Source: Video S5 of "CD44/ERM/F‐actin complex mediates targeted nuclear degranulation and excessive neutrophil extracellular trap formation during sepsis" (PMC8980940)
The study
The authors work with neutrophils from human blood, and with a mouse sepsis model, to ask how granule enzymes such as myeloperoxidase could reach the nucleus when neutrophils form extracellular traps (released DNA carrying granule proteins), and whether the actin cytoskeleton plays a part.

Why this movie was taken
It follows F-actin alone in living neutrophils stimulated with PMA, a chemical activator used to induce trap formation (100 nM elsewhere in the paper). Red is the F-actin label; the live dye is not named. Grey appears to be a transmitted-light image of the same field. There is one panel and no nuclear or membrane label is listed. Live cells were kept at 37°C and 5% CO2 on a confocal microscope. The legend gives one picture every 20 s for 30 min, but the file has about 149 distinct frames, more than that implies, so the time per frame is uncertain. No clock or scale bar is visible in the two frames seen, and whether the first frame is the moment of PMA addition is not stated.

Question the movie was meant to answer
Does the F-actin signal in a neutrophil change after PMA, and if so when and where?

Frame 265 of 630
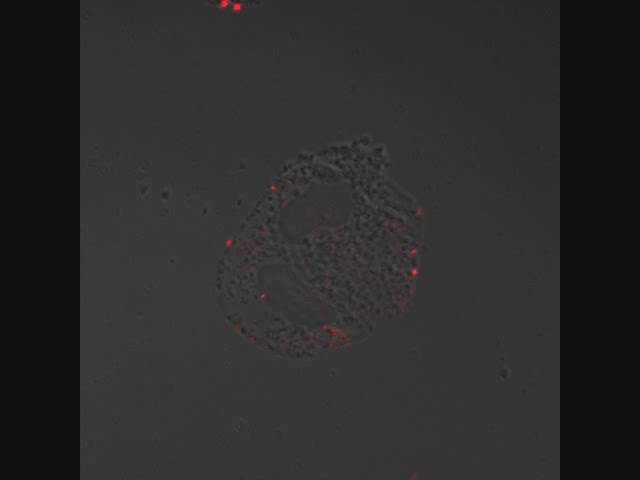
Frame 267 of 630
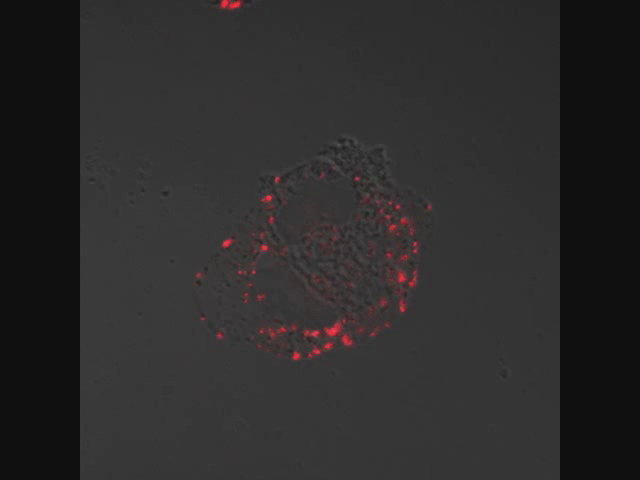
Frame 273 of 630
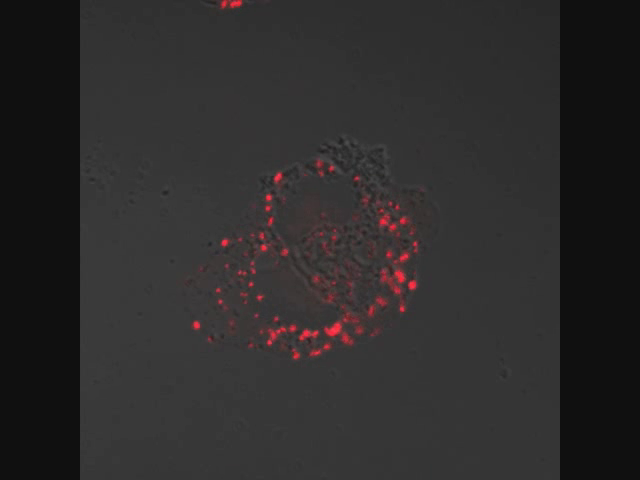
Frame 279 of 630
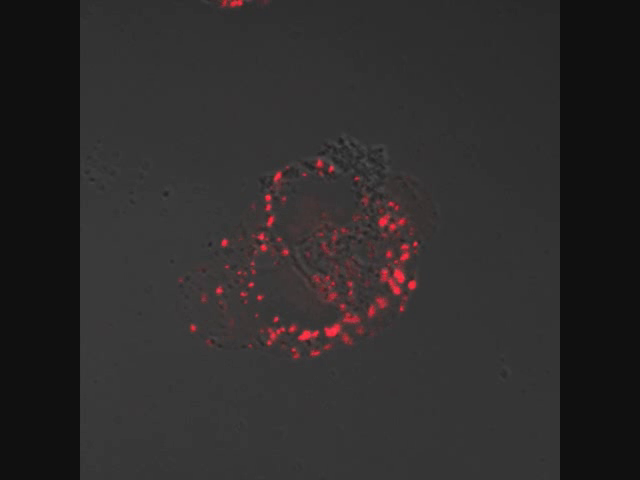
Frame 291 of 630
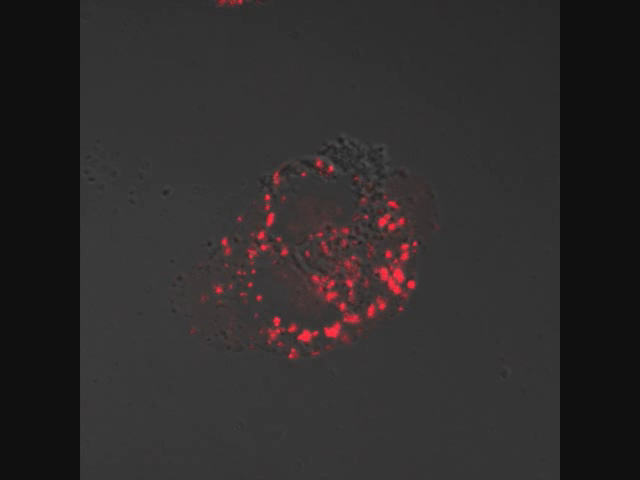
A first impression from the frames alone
F-actin label appears only after the cell is breached, in an outside-to-inside order. Frames: the intact cell ruffles, extends a pseudopod and spreads with almost no F-actin label. At frame 255 a granule plug and a bleb break out, still almost unlabelled. Puncta appear at the margin by about frame 261, brighten steeply by frame 267, and the granule mass fills later (279-303). Established: protrusion of this kind needs filaments, so label absence does not mean actin absence. Inference: the re-polymerisation in the authors' legend could instead, or partly, be dye reaching existing actin once the membrane fails. The short lag after the breach and the inward order fit entry and diffusion. True assembly triggered by calcium or ATP loss remains possible.

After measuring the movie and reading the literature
Actin dye lights two neutrophils as they collapse
In the movie offered as evidence that actin filaments re-form 10-15 minutes after stimulation, the actin dye lights up only once the neutrophil breaks open, as it does in a second cell but not a third, so part of the apparent re-formation may be dye getting in, which these movies cannot prove.

The tests that would decide cause (permeability dye, independent actin reporter, latrunculin, on-stage permeabilisation) do not exist in these movies. What follows is a pattern in few cells.

A neutrophil that spreads must contain actin filaments. The S5 cell doubles its footprint with virtually no F-actin label. At frame 255 a granule plug and a bleb burst out, still with virtually no label. One raw image later puncta appear, and the summed signal rises about 25-fold over the next seven images. Half-rise moves from frame 264 at the rim to 282 at the centre. The first reader's observation holds, except that the order is graded: faint interior and nuclear haze is there from the first labelled image. At 20 s per raw image the breach falls at about 14 min (inference), inside the window in which the authors place re-polymerisation.

Across the movies, 2 of 3 collapsing cells light up. In S1 the upper cell stays dim while the medium has a red excess, then fills as it collapses, and the medium's excess falls from about 6 to 1-2 (r = -0.97; one cell), with stable specks. That fits probe entry, but medium tint also varied before collapse, one region later returned to 5.0, and two monotonic curves correlate easily. The third cell, in S2/S3, collapses, slowly gains DAPI and stays almost red-negative. Its medium shows no visible red, so entry can explain it, but clipping may hide weak signal.

The strongest evidence against is that at least 4 cells (S1 lower, S2 upper and lower, S6) carry label with no rupture seen. Either the probe enters some intact cells or those were already leaky.

The paper's fixed cells have F-actin label when naive and at 10 min, so the dark start of S5 is probably missing label rather than missing actin. Stain is stronger after PMA in Fig 2A and 5B, which allows some real increase. The only F-actin stain named is phalloidin, which is impermeant; its live use is inferred.

I put probe entry as the main cause in the S5 cell at about 55%, true post-breach assembly at 20%, the authors' reading at 15%. That impermeant probes light broken cells is known; left as new is that this may affect one cited movie of a trap-formation model. The claim goes no wider than these cells.

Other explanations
1. True post-breach actin assembly (calcium, loss of sequestering), about 20%. For: label is structured; S1 cytoplasm goes from haze to patches; Fig 2A shows more F-actin stain after PMA in fixed cells. Against: S1 nuclear area fills too; S1 medium falls meanwhile; the collapsed S2 cell does not light up. Untested: latrunculin, independent reporter.
2. Probe-driven assembly: entering phalloidin stabilises filaments. Cannot be separated; counted as a contribution to the main reading.
3. Permeant probe with real depolymerisation then repolymerisation before any breach, as the authors say, about 15%. For: at least 4 cells labelled without seen rupture. Against: in S5 no rise precedes the plug, and the cell is dark from its first image while it spreads.
4. Non-specific staining of opened granules or nuclei, or autofluorescence, about 7%. For: nuclear haze and granule-zone fill. Against: S2 left collapsed cell stays almost dark.
5. Focus, gain or splice artefact, about 3%. Against: stable grey, reference speck and S1 specks.

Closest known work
Nearest opened: PMC13504987 (passages): phalloidin is a membrane-impermeable F-actin probe that needs a carrier to enter living cells. Same principle. Left as new: only that a breach-timed label rise underlies one cited movie in a NETosis model (2 cells), not the principle.
PMC6138659, Neubert 2018 (passages): SiR-actin, F-actin more prominent in the first 30 min after PMA, then diminishing. Differs: a probe used without permeabilisation, no breach-timed rise in the passages read. Its early gain is compatible with real actin increase.
PMC7502743, Thiam reply (opened): actin disassembles early in NETosis, four probes; it also describes Liu's opposite finding, phalloidin rising at 60 min after PMA.
PMC10418979 (passages): phalloidin on fixed NETosis stages; no live entry.
PMC8899566 (search result only): ROCK and actomyosin in NETosis.
No paper with breach-timed actin label in NETosis found; search covers titles and abstracts only.

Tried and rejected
Gain or focus change (stable specks and grey). Medium depletion in the main movie: untestable, red clipped to zero. Strict outside-to-inside wave: rejected, interior haze in the first labelled image. DAPI as permeability reporter: rejected; S1 upper nucleus stays DAPI-negative after collapse, and the CytB cell in S7 is DAPI-positive but red-negative. 149 independent time points: extras look like codec refreshes. A fixed 10-15 min clock across movies: not tested, start of PMA unknown. One script ran out of memory and was rerun.

